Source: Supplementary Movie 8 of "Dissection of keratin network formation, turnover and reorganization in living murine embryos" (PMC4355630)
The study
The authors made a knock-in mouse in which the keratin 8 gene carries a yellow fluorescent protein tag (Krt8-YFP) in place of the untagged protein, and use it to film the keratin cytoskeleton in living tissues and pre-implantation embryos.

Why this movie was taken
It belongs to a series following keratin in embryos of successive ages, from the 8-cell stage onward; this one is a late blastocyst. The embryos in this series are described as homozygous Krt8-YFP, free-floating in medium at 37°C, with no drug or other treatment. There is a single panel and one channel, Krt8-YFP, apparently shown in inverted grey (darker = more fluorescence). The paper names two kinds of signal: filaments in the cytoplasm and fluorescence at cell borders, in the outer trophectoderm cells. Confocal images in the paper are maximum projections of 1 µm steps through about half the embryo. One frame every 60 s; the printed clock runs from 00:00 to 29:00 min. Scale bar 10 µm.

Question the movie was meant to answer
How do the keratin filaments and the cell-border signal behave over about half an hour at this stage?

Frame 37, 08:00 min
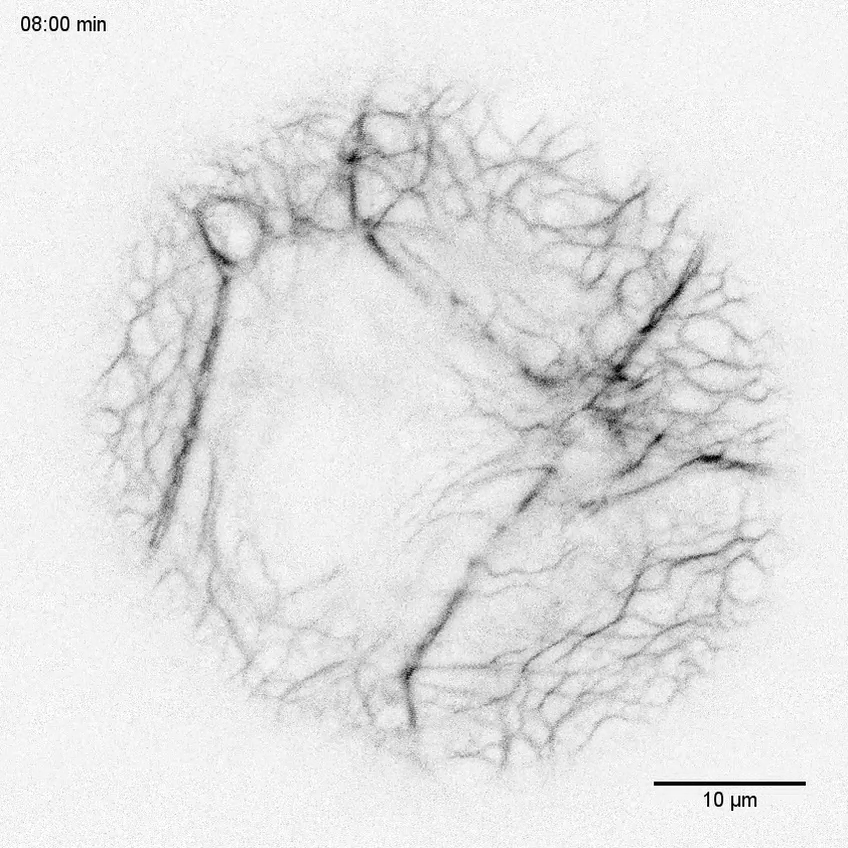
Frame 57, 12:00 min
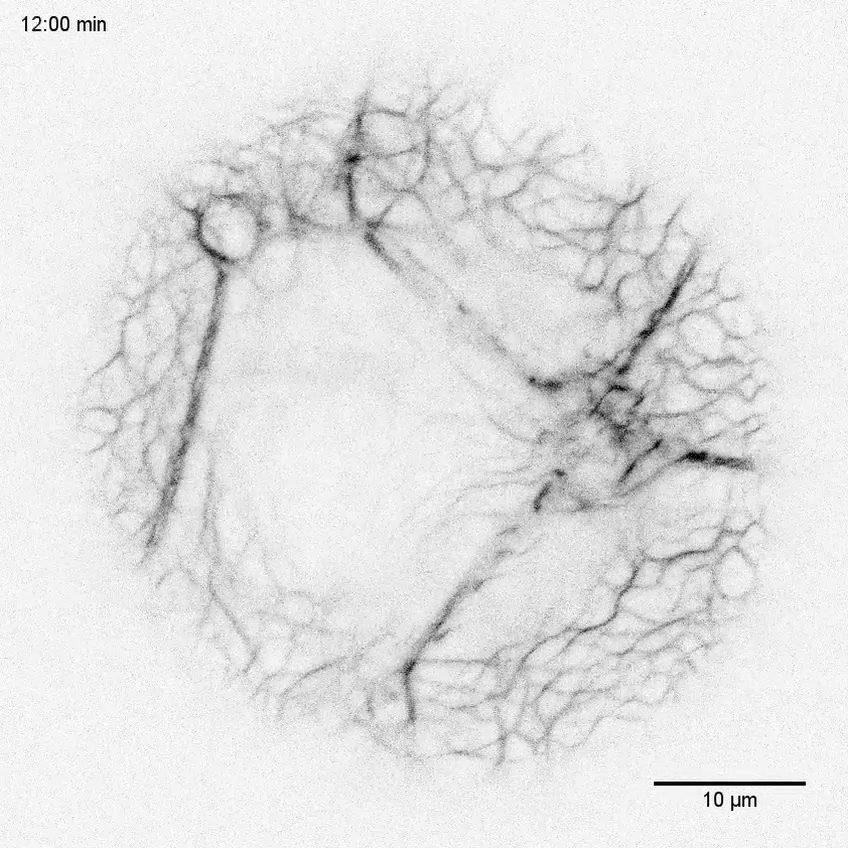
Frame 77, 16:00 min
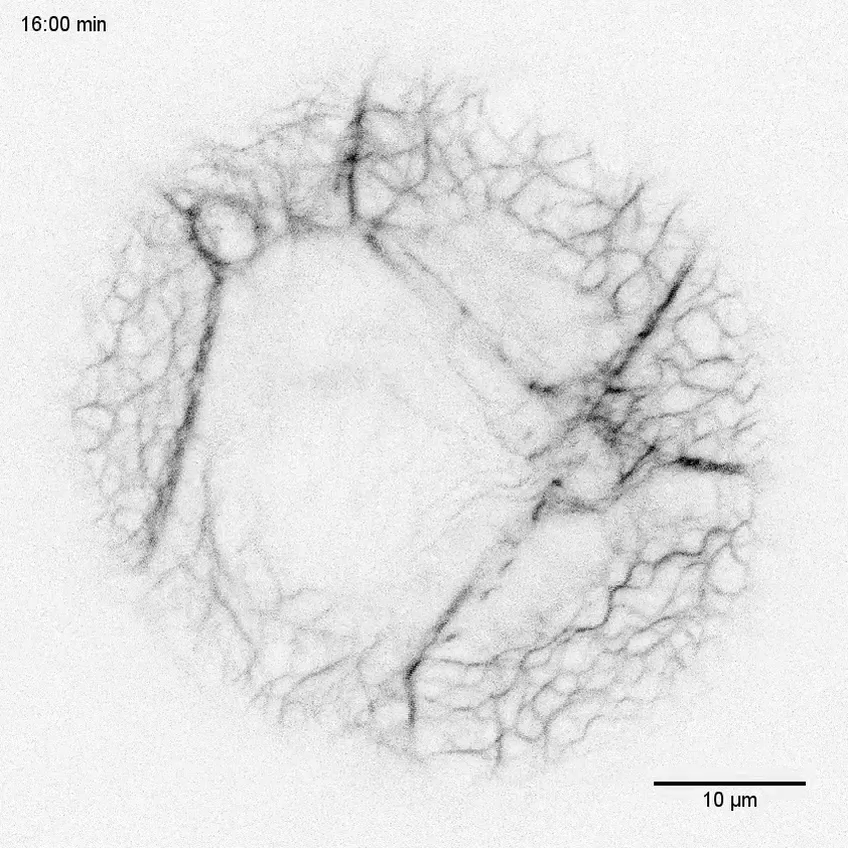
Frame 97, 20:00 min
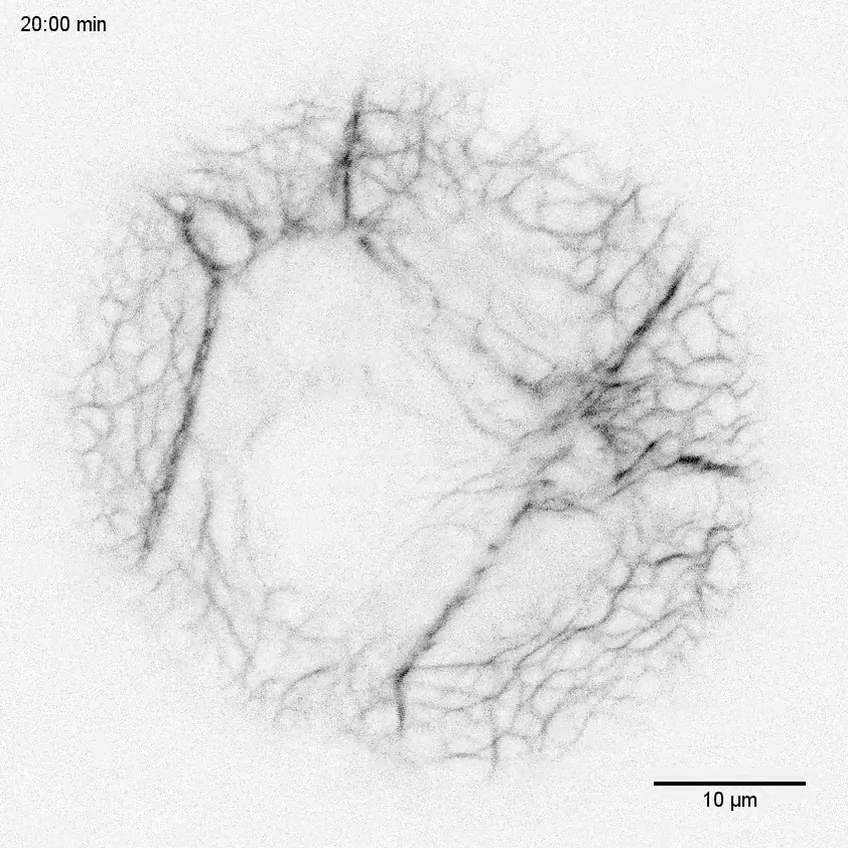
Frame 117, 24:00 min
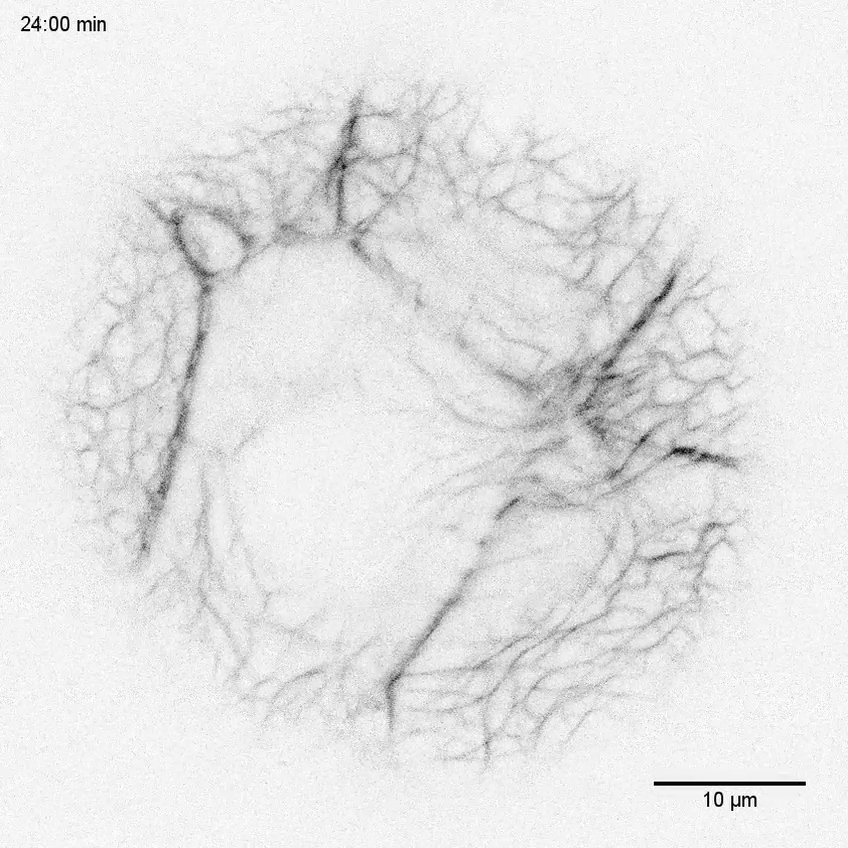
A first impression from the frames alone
One local contraction-like episode with reversible filament buckling in several cells. Seen: the distance across the convergence holds near 12.7 µm to 8 min, falls to about 11.0 µm at 15 min and returns to about 13 µm by the end. The pale cell's arc folds into a V, and the lower cell's bundle zigzags and later straightens. Established: intermediate filaments resist stretch well but buckle when compressed. Inference: keratin here may act as an in vivo strain gauge for a minutes-long contraction in a blastocyst wall. The background describes no such event. Rolling explains only part of it, and one cycle does not show an oscillation.

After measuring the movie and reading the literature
A patch of embryo wall shrinks and reopens
In one living mouse blastocyst filmed for half an hour, one patch of the outer cell layer where several cells meet shrank by about a third in the projected image over 12 minutes and then mostly reopened, while a nearby cell border became wavy and straightened again.

What cannot be tested comes first: there is no depth, no myosin or membrane signal, and no second late blastocyst filmed at this rate. This is one event in one embryo.

The source paper offers the film as evidence that the late-blastocyst keratin network is stable. Over most of the field that is fair. Where several trophectoderm borders converge on the right, it is not.

I followed the keratin texture minute by minute. A patch about 9 µm across shrinks from about 3 min to 70% of its projected area at 15 min, and returns to 84% at 20 min and 92% at 29 min. It shrinks along both axes. The large pale cell beside it expands by 14% and returns with similar timing, while three distant regions show no dip. The deepest of 194 overlapping windows lies here, 0.27 against a median of 0.014. Two of three landmark distances fall 12-16% and recover; the third does not, and the thick border shortens throughout. The first reader's absolute distances and 8-min start did not reproduce; the proportional drop did.

Keratin shape changes are less secure than claimed. The segmented border becomes wavy at 12-18 min and straight again, whereas a distant straight border does not. A thin lower-cell filament becomes wavy by 10 min but is then lost, and the control lines are noisy. The pale cell's arc crumples and a smooth arc reappears, by eye only; its measured tortuosity did not rise before the trace failed. The lower zigzag bundle shows no clear episode. So one border has a measured full cycle; no filament does.

Frame errors, bleaching and global defocus do not explain the event. Rolling, fitted generously, predicts at least 91% of the area at 15 min. Bending of the wall out of the image plane is the main rival: tilt alone would need near 45 degrees (inference), but the patch sharpens late, so depth may have changed. Whether the patch pulls or its neighbours push is open.

Neither of two mid-blastocyst movies measured shows a comparable dip: 0.12 and 0.15. They are younger, with mostly particulate keratin, so are weak controls.

Figure 5h' prints the gathered state at 14 min, but the paper points elsewhere and calls the network stable. The nearest paper opened describes cortical contraction waves of 80 s period in mouse embryos, without keratin dynamics. I judge the projected deformation real, a contraction its likeliest cause, and filament buckling plausible but not shown. The strain-gauge idea goes beyond this evidence.

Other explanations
1. Local bending of the wall out of plane (dimple or bulge). About 30%. For: projection hides depth; patch sharpness changes late. Against: 30% by tilt alone needs about 45 degrees of slope (inference); the border becomes wavy in-plane. May coexist with contraction.
2. Push from outside: pale-cell expansion, pressure change, wall slackening. About 12%. For: pale cell +14%. Against: no dip elsewhere; the visible disc shrinks steadily, 47.8 to 45.9 µm. Active push and pull cannot be separated.
3. Rigid rolling. Under 5% as sole cause. Sphere fits at radii 24, 30 and 46 µm predict patch area 0.91-0.93 at 15 min against 0.70, with residuals of 10-11 px, so the model also fits poorly.
4. Focus, bleaching, spliced frames, scaling. About 2%: even steps, steady bleaching, flat control sharpness; local refocus is covered under 1.
5. Keratin remodelling without cell deformation. Under 5%: borders and neighbouring cells move coherently. Reassembly may still account for the filaments that reappear late.

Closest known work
Nearest, PMC8982894 (opened): periodic cortical contraction waves in mouse embryos, 80 s period at the 8-cell stage, reported also at the blastocyst stage. Same: spontaneous contraction in the preimplantation mouse embryo. Differs: seconds-scale waves, no keratin. Left as new: one slow (about 20 min) local shrink-and-reopen event in late trophectoderm, seen through keratin, with a wavy border.
PMC13558057 (opened): keratin bundling in stretched epithelia; blastocysts suggested for study. Stretch, not shrinkage.
PMC9751397 (opened): same Krt8-YFP mouse, late blastocyst to gastrulation; no such event in the passages read; live stacks every 15 min or slower.
PMC8096435 (opened): myosin mutants, pulsatile contraction near the 8-cell stage; no keratin in the passages read.
Abstract only, not opened: PMC9228066 (vimentin under compression), PMC6993166 (whole-blastocyst contraction in human embryos), PMC7043108 (pulsed actomyosin review).

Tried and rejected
Rigid sphere rolling at three radii. Duplicate or spliced frames, bleaching, global defocus. Global collapse. Frame interval as the reason for absence in Movie 7: Movie 8 thinned still shows the dip. Automatic tracing of the lower zigzag bundle showed no clear episode, and the arc trace failed at 8 min. Periodicity cannot be judged from one cycle.

